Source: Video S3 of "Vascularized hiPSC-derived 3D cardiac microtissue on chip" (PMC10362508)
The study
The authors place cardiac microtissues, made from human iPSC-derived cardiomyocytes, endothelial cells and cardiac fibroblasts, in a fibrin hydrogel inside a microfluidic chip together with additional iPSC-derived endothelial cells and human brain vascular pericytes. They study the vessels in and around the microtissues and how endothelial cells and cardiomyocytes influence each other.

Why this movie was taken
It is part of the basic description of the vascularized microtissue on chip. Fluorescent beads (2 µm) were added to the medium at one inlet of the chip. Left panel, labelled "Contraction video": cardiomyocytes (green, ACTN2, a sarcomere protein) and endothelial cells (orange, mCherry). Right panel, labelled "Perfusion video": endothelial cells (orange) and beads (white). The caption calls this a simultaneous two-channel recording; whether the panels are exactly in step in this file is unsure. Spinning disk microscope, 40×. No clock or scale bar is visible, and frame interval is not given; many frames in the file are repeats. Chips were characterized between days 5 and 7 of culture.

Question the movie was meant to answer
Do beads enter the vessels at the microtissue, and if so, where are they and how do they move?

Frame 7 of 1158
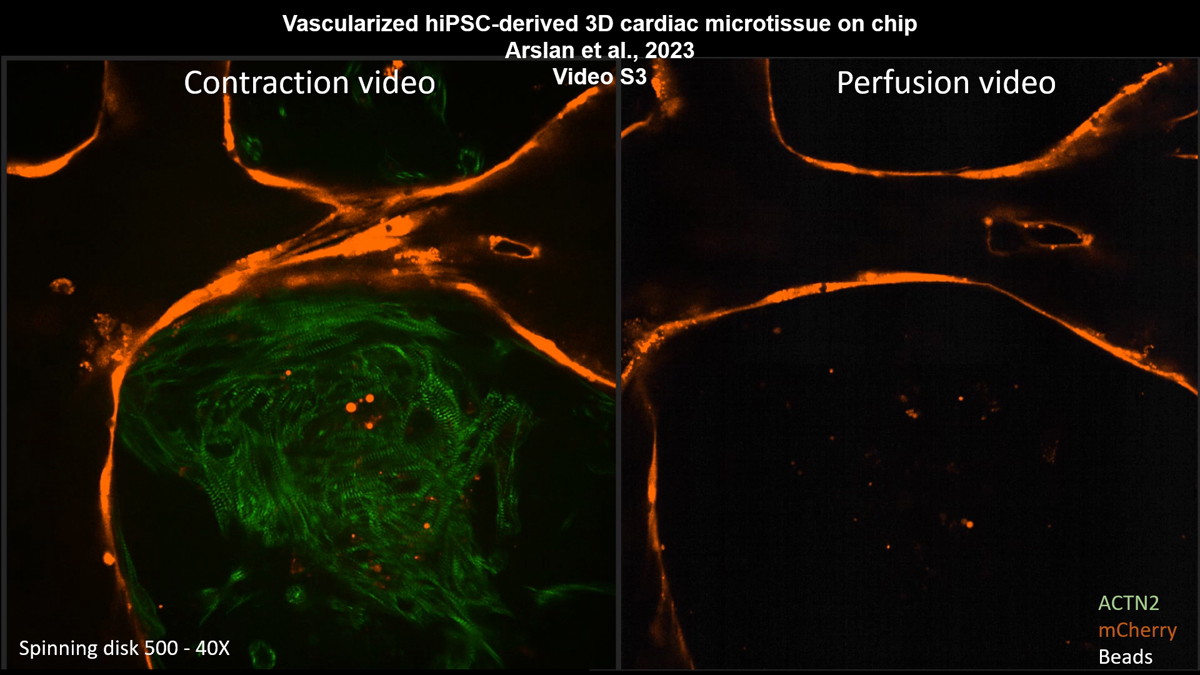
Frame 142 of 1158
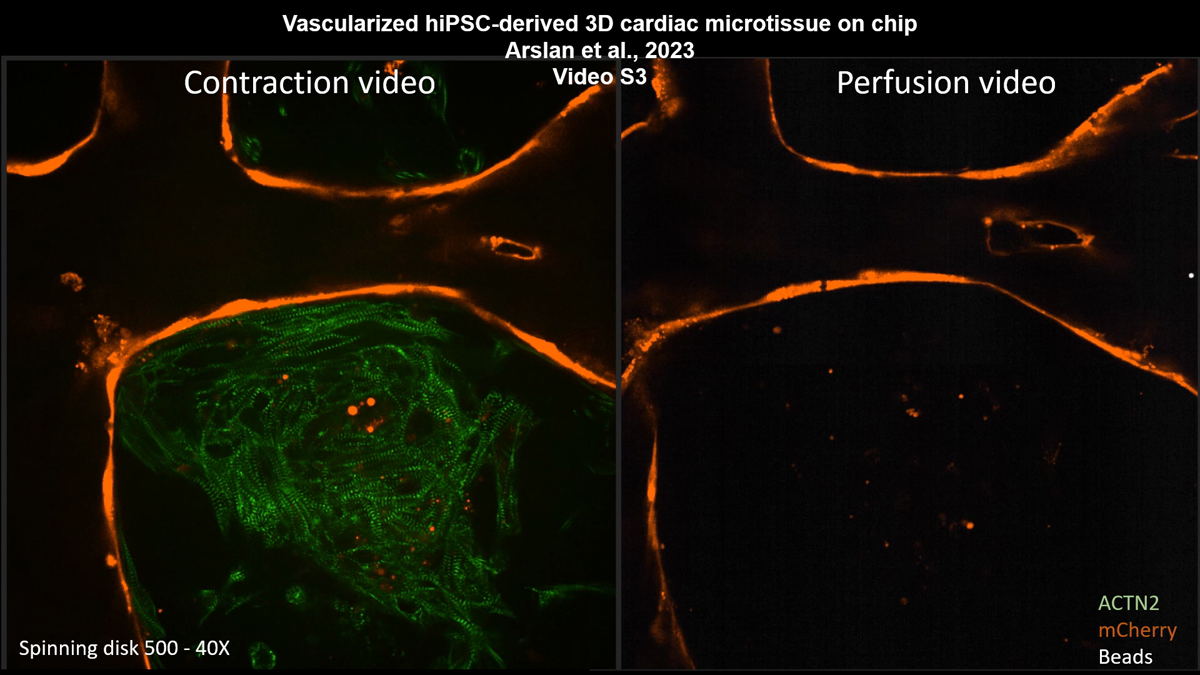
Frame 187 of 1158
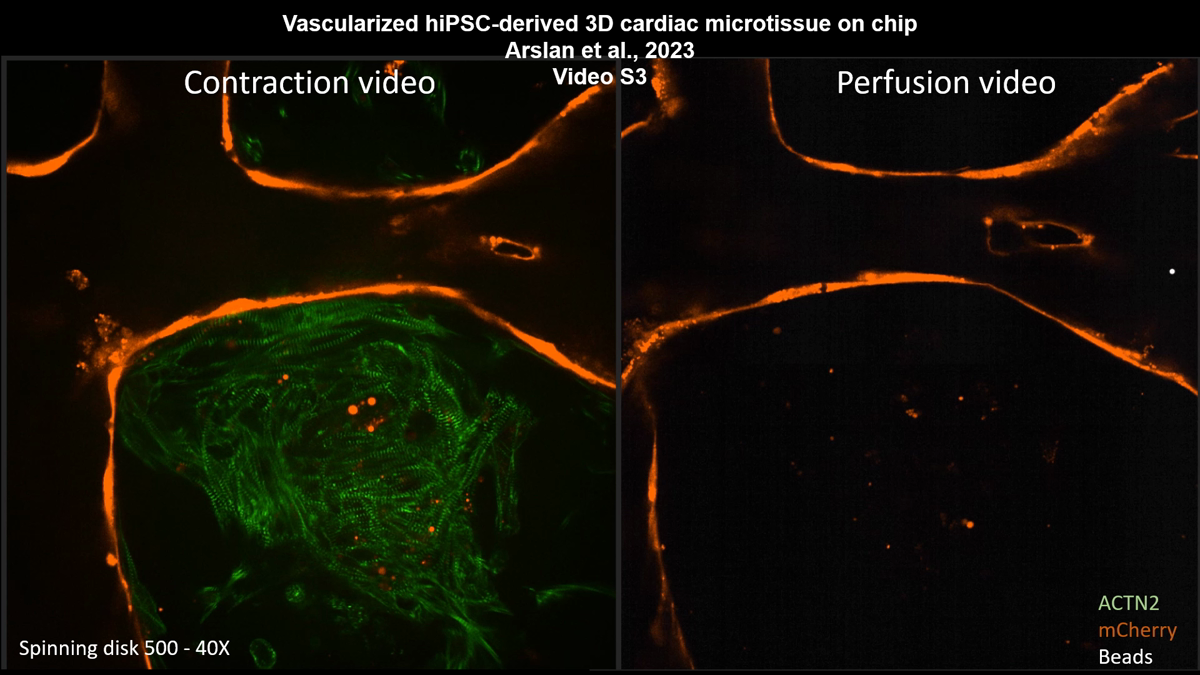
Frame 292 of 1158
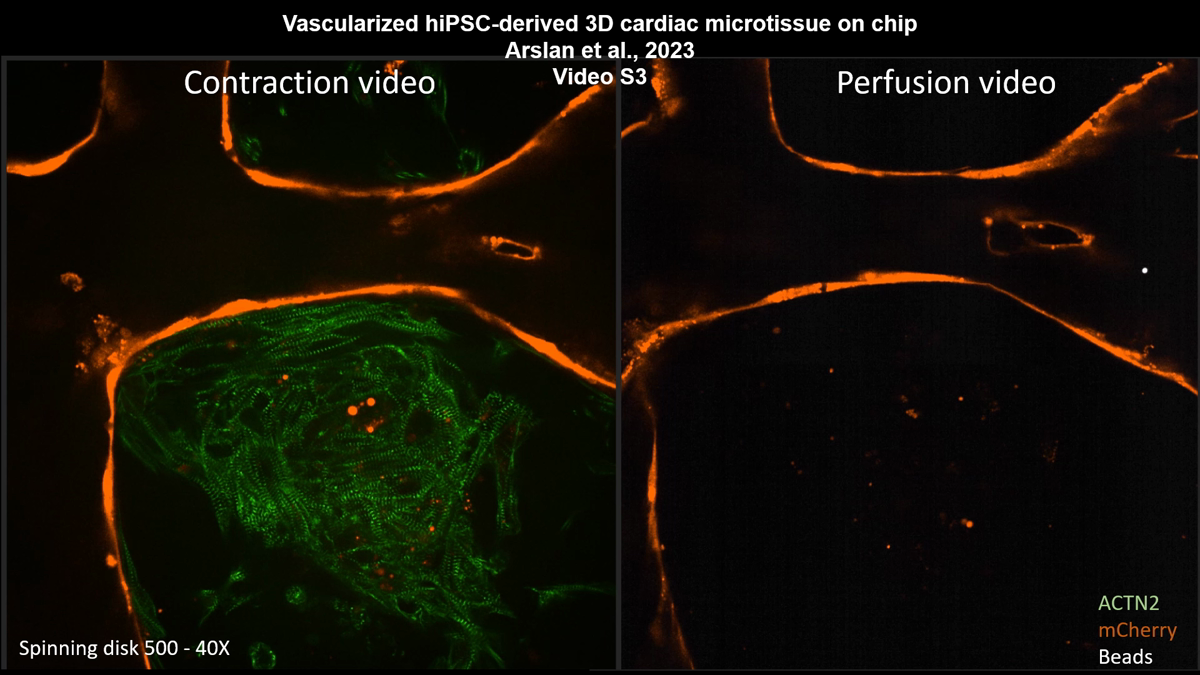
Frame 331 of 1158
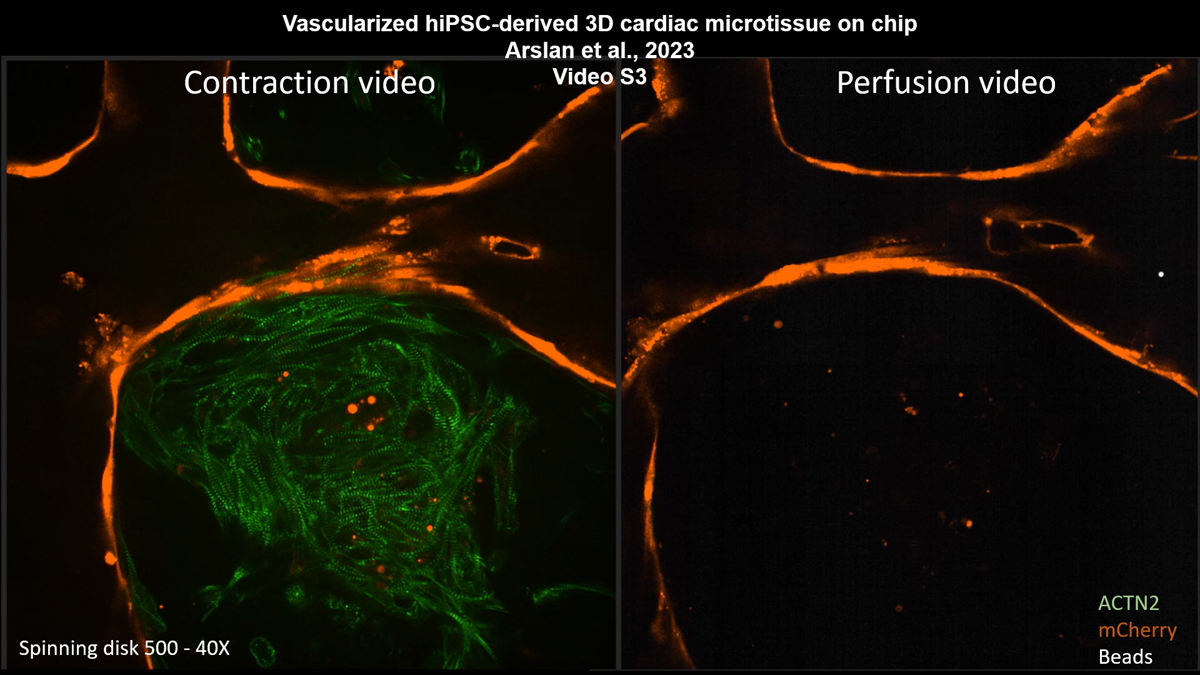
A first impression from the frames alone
The contracting tissue bulges outward into the vessel instead of pulling away from it. The wall and the mCherry spots inside the tissue shift toward the lumen during beats, with the wall moving far more than deeper spots. Simple shrinkage of a compact tissue would draw the wall inward. Myofibrils at this edge run parallel to the wall. Muscle keeps its volume as it shortens, so shortening along the wall should thicken the layer toward the vessel; this link is inference. Myofibril layout at the edge could therefore set whether a beat compresses or dilates a neighbouring vessel. Movement in depth complicates the reading.

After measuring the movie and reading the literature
Beating tissue lifts into a neighbouring vessel's view
In one lab-grown heart tissue, every beat brings muscle and vessel lining into what was open vessel in the imaged slice, but much of that apparent bulge is tissue moving up or down through the slice, and only one strip of muscle appeared to shorten along the wall and thicken toward the vessel.

What would settle this cannot be done here: no beating z-stack exists, fibre angle could not be compared with wall motion across tissues, and the attempt to measure sarcomere shortening gave no support. Everything below concerns one edge of one microtissue.

The movement is there. In 3 of 3 unique left-panel beats and 5 of 5 right-panel beats the wall's image and nearby spots shift toward the lumen. The left panel loops, so its ten onsets are three beats. The wall shifts about 17-47 px on the left, depending on place and edge, and about 15 px on the right; spots inside move 0-5.5 px. The opposite wall hardly moves.

Much of this is not a sideways bulge. At peak the slice contains an endothelial sheet seen face-on, striated fibres beneath it and a strand joined to the opposite wall, none of them there at rest (3 of 3 beats). A spot under the wall brightens in 5 of 5 beats. These show tissue changing depth. Fibres just under the wall, tracked in one beat, move 4-11 px. That is roughly a fifth of the lumen-side edge shift, but between about a fifth and three fifths of the tissue-side shift, so true motion toward the vessel is not negligible. If the vessel side slopes, which is inferred, a small rise would sweep its outline far sideways. In the left panel the deeper tissue also shifts 2-4 px nearly as a block, although the deepest right-panel spot does not move.

Does shortening along the wall thicken the muscle? In one of four regions, the left half of the edge, it looks so: about 8% shortening and 11% thickening in 3 of 3 beats, controls within 0.3%. Against it, the right half thickens slightly without shortening, the next layer thins, slice area grows 3-5% where constant area would be expected from purely in-plane motion, and the texture changes at beat onset, so tilt may supply part of the signal. In Video S2 tissue again enters the slice, but the muscle nearest the vessel moves away from it in the one beat tracked. The cause is therefore untested, and fibre layout was not shown to control direction.

The source paper already says lumens contract with the muscle and drive oscillating flow; its Fig S1 shows bead traces over the resting slice. Shortening-and-thickening is an established model of vessel narrowing in heart muscle (PMC8245389). What is left is a modest local strain of a known kind, beside a larger depth movement that makes the wall appear to bulge.

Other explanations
1) Shortening along the wall thickens the layer (first reader). For: edge-left, 3/3 unique beats. Against: only 1 of 4 regions; edge-right thickens without shortening; layer below thins; S2 edge moves away from the vessel, 1/1; tilt and shear can mimic part, with texture match falling to 0.59-0.69 in one step; striation spacing did not shorten. Minor contributor about 40%; main cause about 10%.
2) Shift of the whole tissue by traction elsewhere. For: left panel moves 2-4 px lumenward over about 220 px of depth including the far side; side wall moves outward 2-5 px at y=500-580. Against: the deepest right-panel spot moves 0 px; side wall moves inward about 3 px at y=420; cannot explain extra edge motion. Contributor about 60%.
3) Wall contracting by itself or drawn in by lumen pressure: no direct test; fibres move with it; about 5%.
4) Stage or focus jump, splice or display artefact: opposite wall and the small ring stay nearly fixed; about 2%. Looping and green/orange lag (frames 5-13, 37) are real but do not create the motion.

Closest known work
Nearest: PMC8245389 (opened), a review giving the 'muscle shortening and thickening' model: myocytes shorten parallel to capillaries, gain cross-section and narrow vessels, validated in arterioles and venules. Same mechanism as the reader's. Left as new: only a measured local strain beside one vessel in a self-assembled human tissue, 1 of 4 regions, in a single optical slice. PMC10362508 (source, opened): same movie; synchronous lumen contraction stated, no strain or direction found. PMC10858047 (opened): vascularised cardiac spheroids on chip; suggests contraction may drive flow, not shown formally; no wall deformation in passages read. PMC11554812, PMC8919076 (not opened, search openings only): models coupling contraction to coronary flow.

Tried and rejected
Striation spacing as a direct test of shortening: the first version hit the band edge, a long version returned nothing, the last kept 9 of 40, 3 of 42 and 3 of 48 patches, giving peak/rest ratios of 1.087, 1.140 and 1.085, that is longer, not shorter. In edge-left the rest-rest spread reached 1.11, and the method never showed a known shortening, so it is uninformative; it certainly does not support shortening. One-jump tracking at y=318 gave -21 px; stepwise tracking gave 4-11 px, back-tracking within 1 px at 7 of 8 edge points, 3 px at the eighth, so I judged the former a mismatch to newly entered fibres, though the fibres could have changed depth in either. Right-panel edges at the crop limit were discarded. Timing between panels was not used, because the left one loops and the panels beat at different file rates.

